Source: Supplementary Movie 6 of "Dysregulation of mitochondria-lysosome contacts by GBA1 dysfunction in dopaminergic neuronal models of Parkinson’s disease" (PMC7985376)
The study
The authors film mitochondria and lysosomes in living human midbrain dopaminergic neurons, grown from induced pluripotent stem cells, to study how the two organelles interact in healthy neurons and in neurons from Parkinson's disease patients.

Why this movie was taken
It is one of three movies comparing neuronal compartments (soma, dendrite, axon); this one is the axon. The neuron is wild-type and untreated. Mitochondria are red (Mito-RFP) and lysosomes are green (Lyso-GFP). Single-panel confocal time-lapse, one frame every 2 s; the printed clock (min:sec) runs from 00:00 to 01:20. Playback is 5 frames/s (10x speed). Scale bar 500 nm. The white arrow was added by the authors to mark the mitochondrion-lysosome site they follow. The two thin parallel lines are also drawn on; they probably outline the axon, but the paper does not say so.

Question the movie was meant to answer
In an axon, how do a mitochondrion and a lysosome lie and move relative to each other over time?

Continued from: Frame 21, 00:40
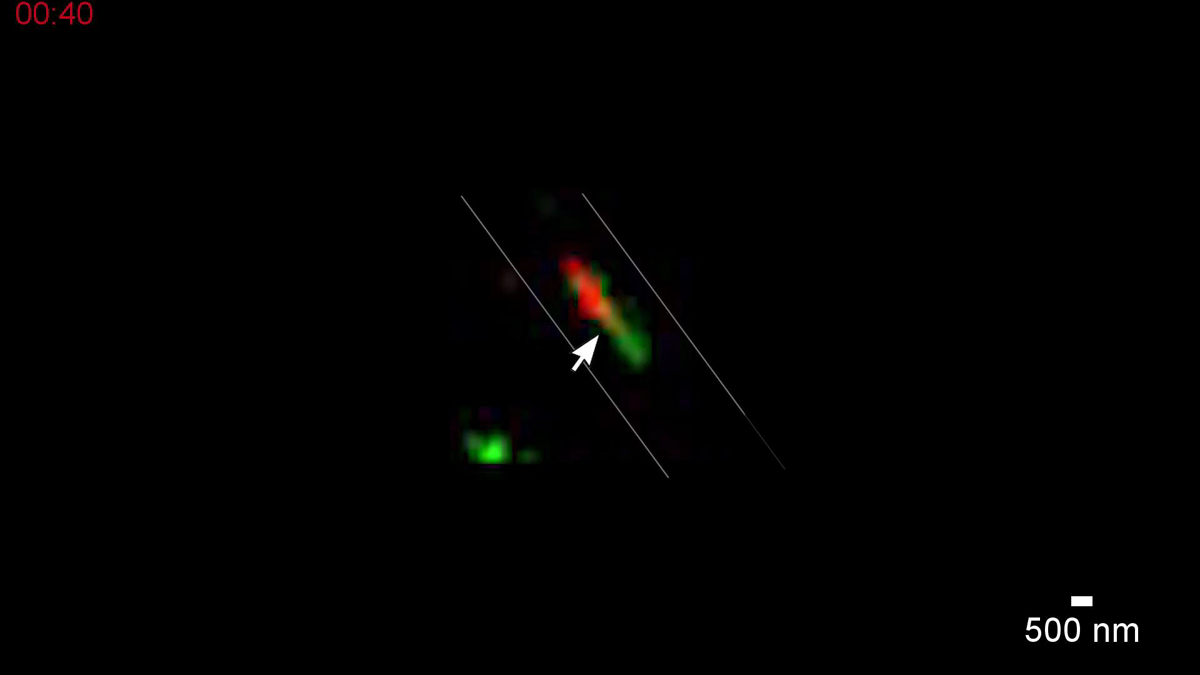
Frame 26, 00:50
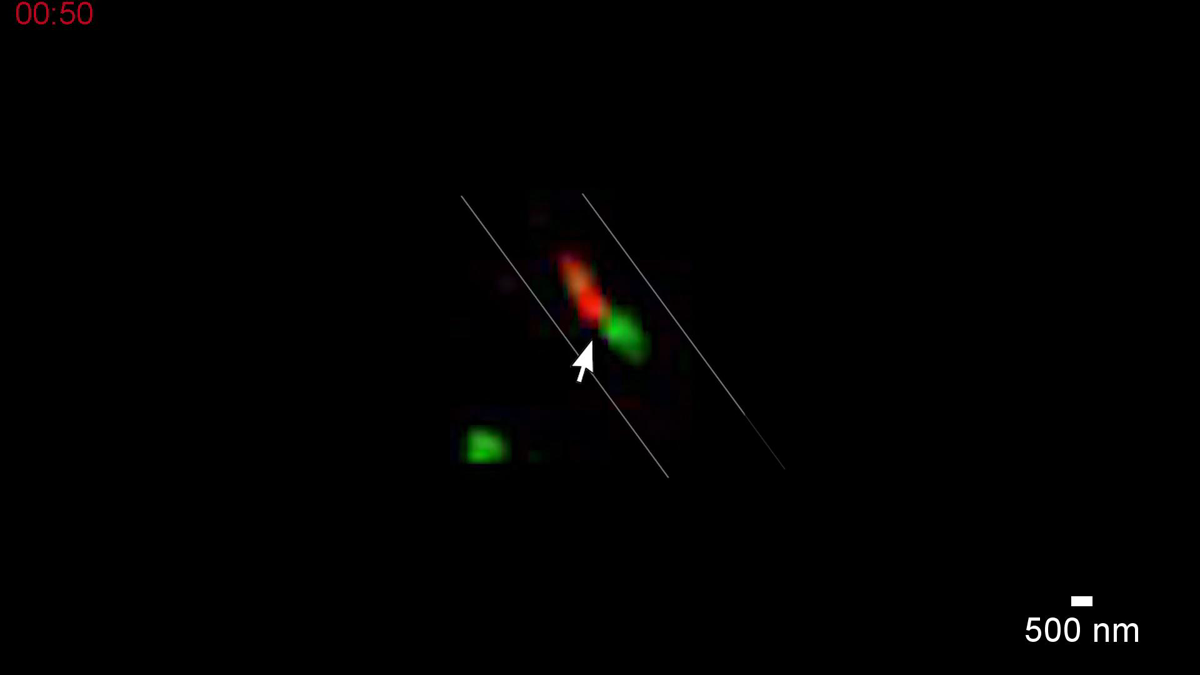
The mitochondrion and lysosome shrink their contact from a long overlap to a short end-to-end junction, but do not part. By 00:42 the thin mixed strip has shortened, and by 00:44 it is mostly gone, leaving a compact Mito-RFP rod whose near end has drawn back roughly 0.3 µm. Its far end moves little and its total Mito-RFP signal hardly changes, so the stretched tip probably slid back along the lysosome rather than simply leaving focus. No separate Mito-RFP piece remains on the lysosome, so the frames give no sign that the thinned region divided.

The lysosome becomes a shorter, broader oval over the same seconds, then holds its place through 00:50 with a small mixed spot at the junction. The second lysosome's signal is brightest on the flank facing the partner at 00:42. By 00:44 it lies over the mitochondrion's body and by 00:48 it is faint and slightly toward the opposite side, so this lysosome may be crossing above or below the rod. Keeping one junction for 50 s while the overlap repeatedly grows and shrinks fits a local tether that allows movement, though two parked organelles abutting remain possible.

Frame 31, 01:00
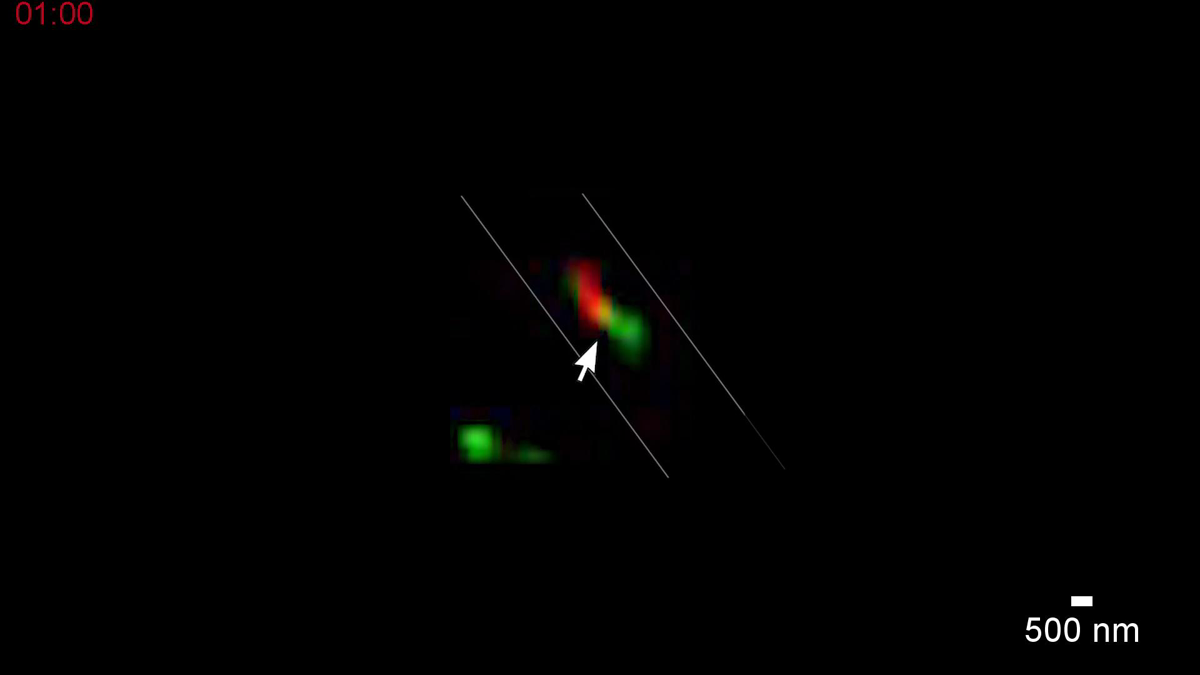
The mitochondrion and lysosome keep their end-to-end junction and overlap a little more there, reaching one minute without separating. The mitochondrion shifts only about 0.2 µm toward its partner, close to the resolution limit. Meanwhile the lysosome shortens until 00:54, then lengthens and bends from 00:56, and the mixed Mito-RFP and Lyso-GFP spot at the junction is stronger by 01:00. A flexible lysosome held at one end could change shape this way, though turning or a slight focus change could too.

The mixed signal inside the mitochondrion's body spreads at 00:52, then becomes a Lyso-GFP rim along the flank facing away from the earlier side contact. This rim is strongest at 00:56–00:58, when it runs almost continuously toward the main lysosome, and is weaker but still distinct at 01:00. This fits a second lysosome slipping from above or below the rod to its other side. A thin extension of the main lysosome would look similar, and the signal is too dim to rule out focus changes.

Neither partner makes a sustained run along the axon. The persistence further favours a tether over chance passing, but without joint transport or a pull that tests the junction, two parked organelles remain possible.

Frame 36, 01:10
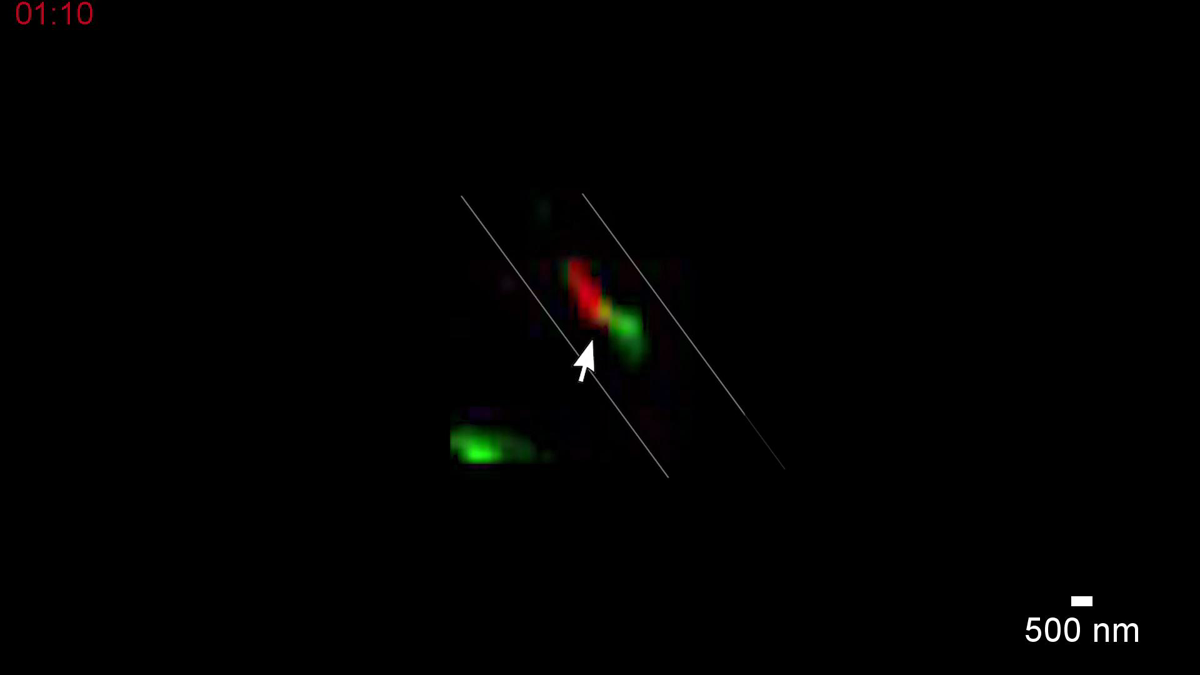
The mitochondrion and lysosome keep their junction through 70 s, while contact elsewhere along the mitochondrion weakens. The second lysosome's faint Lyso-GFP rim is still clear along the far half at 01:02 but gone by 01:04, with only a trace returning near the far tip by 01:10. It probably slipped out of focus. A dim spot about 1.4 µm beyond that tip is already present at 01:02 alongside the rim, so it is probably not the same lysosome.

At the junction, mixed signal stays about the same until 01:06, drops at 01:08 and returns by 01:10, without a lasting gap opening. A single dip this close to the resolution limit need not mean release and rebinding. The lysosome bends from 01:06, its outer end angling away while its near end stays at the mitochondrial tip, as local attachment would allow.

Outside the lines, the lysosomes form one elongated signal from 01:06 that reaches the edge of the recorded field. Lysosomes are probably moving into view there, so the pair's stability is not general stillness, though parking remains possible.

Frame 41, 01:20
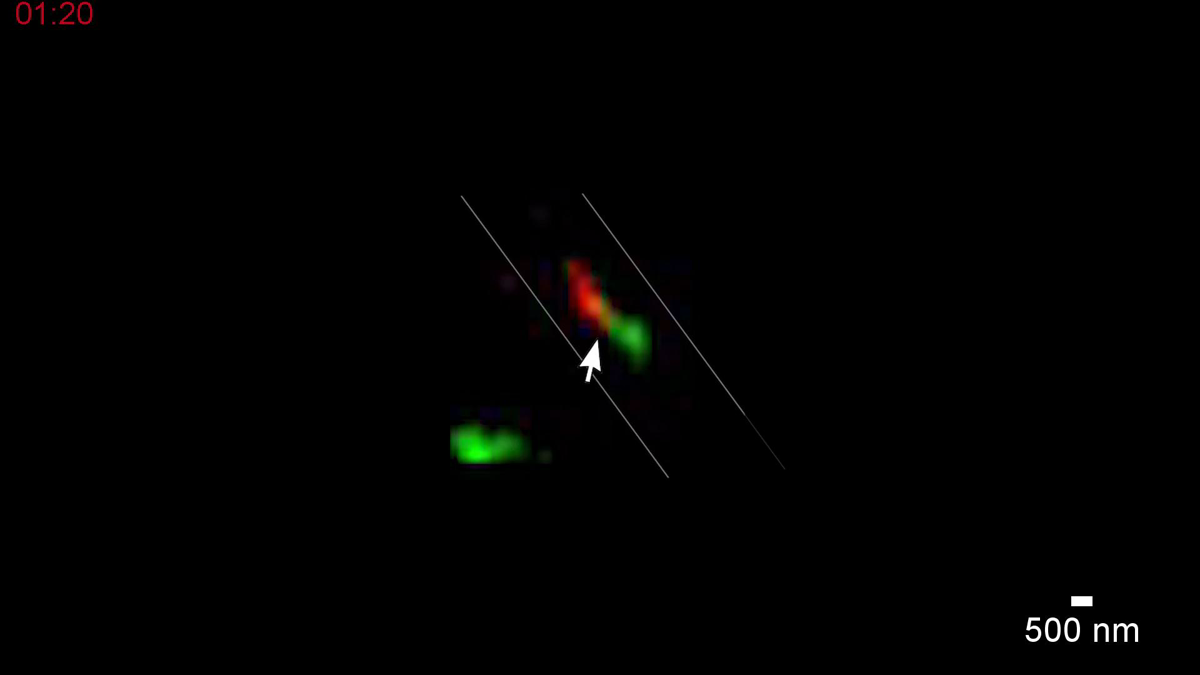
The mitochondrion and lysosome remain joined to the end of the movie, and their junction survives a last small shift of the lysosome. From 01:12 to 01:18 the Mito-RFP rod stays within about 0.2 µm, while the lysosome's bent outer part dims and the mixed signal varies without lasting separation. In the last 2 s the bright center of the Lyso-GFP body shifts about 0.2–0.3 µm away along the axon and its outer end reaches further still, while the mitochondrion's tip hardly moves. A narrow mixed strip along the mitochondrion's near half, already present at 01:18, still bridges the two. A tether would explain this small pull without parting, but only one frame shows it, and a turning lysosome, or a second one over the rod, could look similar at this resolution.

In this axon the partners thus stay together for the full 80 s. They slide, pivot and change shape somewhat independently, without sustained joint transport or visible mitochondrial division. Stable tethering is the likelier reading, but two organelles parked side by side are not excluded, and the contact's full lifetime is unknown because it exists at both ends of the recording.

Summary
A dopaminergic axon positions mitochondria and lysosomes by motor transport and by anchoring. From other cells, the two can also be tethered, promoted by Rab7-GTP and released when Fis1-recruited TBC1D15 drives GTP hydrolysis (PMC11772484). Here one mitochondrion and its lysosomal partner stay closely apposed from 00:00 to 01:20, while the shape of their contact keeps changing. The mitochondrial tip meets the lysosome's flank at 00:00, then the two slide past each other until they lie side by side by 00:12. The lysosomal structure rearranges between 00:16 and 00:24, probably as a second lysosome approaches. At 00:28 the mitochondrion turns and shortens as the lysosome extends outward, and by 00:32 contact narrows to one tip. The rod stretches again at 00:34–00:40, then shortens by 00:44 to an end-to-end junction, which holds with small fluctuations. At 01:20 a narrow strip of mixed Mito-RFP and Lyso-GFP signal still bridges the pair as the lysosome shifts slightly away. Local tethering that permits sliding and pivoting probably explains this, but parking on the cytoskeleton could too.

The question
The movie answers the question partly. In this axon the mitochondrion and lysosome lie mostly along the axon, side by side at 00:12 and end to end at 00:50. They stay close for all 80 s, moving a few tenths of a micrometre relative to each other by sliding, pivoting and changing shape, without sustained transport together or apart. Their small steps are not clearly coordinated beyond the single large change at 00:28. The frames at 00:00, 00:12, 00:28, 00:50 and 01:20 show this clearly. They do not show membrane tethering, because a 10 nm gap is unresolved, nor the contact's full lifetime, because it neither forms nor ends in view. One pair cannot say what is typical of axons.

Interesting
First, the mitochondrion's near end thins along the lysosome without visibly dividing, most clearly at 00:36–00:42, when it is about 0.4 µm wide beside a body of more than 0.6 µm. A tether or motor may stretch it; tilt could mimic this. Confidence is moderate for the shape change, low for force. Super-resolution volume imaging with Drp1 labelled, with and without acute motor inhibition, would separate stretching, attempted fission and tilt.

Second, a fainter Lyso-GFP signal lies along the mitochondrion's far half at 00:00, at 00:16–00:22 and, at varying strength, from 00:34 to 01:02. It sits on the flank facing the partner up to 00:42 and on the opposite flank by about 00:52. One mitochondrion may serve several lysosomes, with contacts of different stability. Confidence is low to moderate, because focus changes could explain it. Fast three-dimensional tracking of individually photolabelled lysosomes would test it.

Third, contact seems to persist near the mitochondrion's near end while the rest parts (00:28, 00:32, 00:50). A specialised tethering patch could sit there. Confidence is low. Correlative electron microscopy could look for it, and expressing GTP-locked Rab7 or blocking TBC1D15's GTPase-activating function, both of which lengthen contacts in other cells (PMC11772484), should prolong contact if Rab7 controls it.

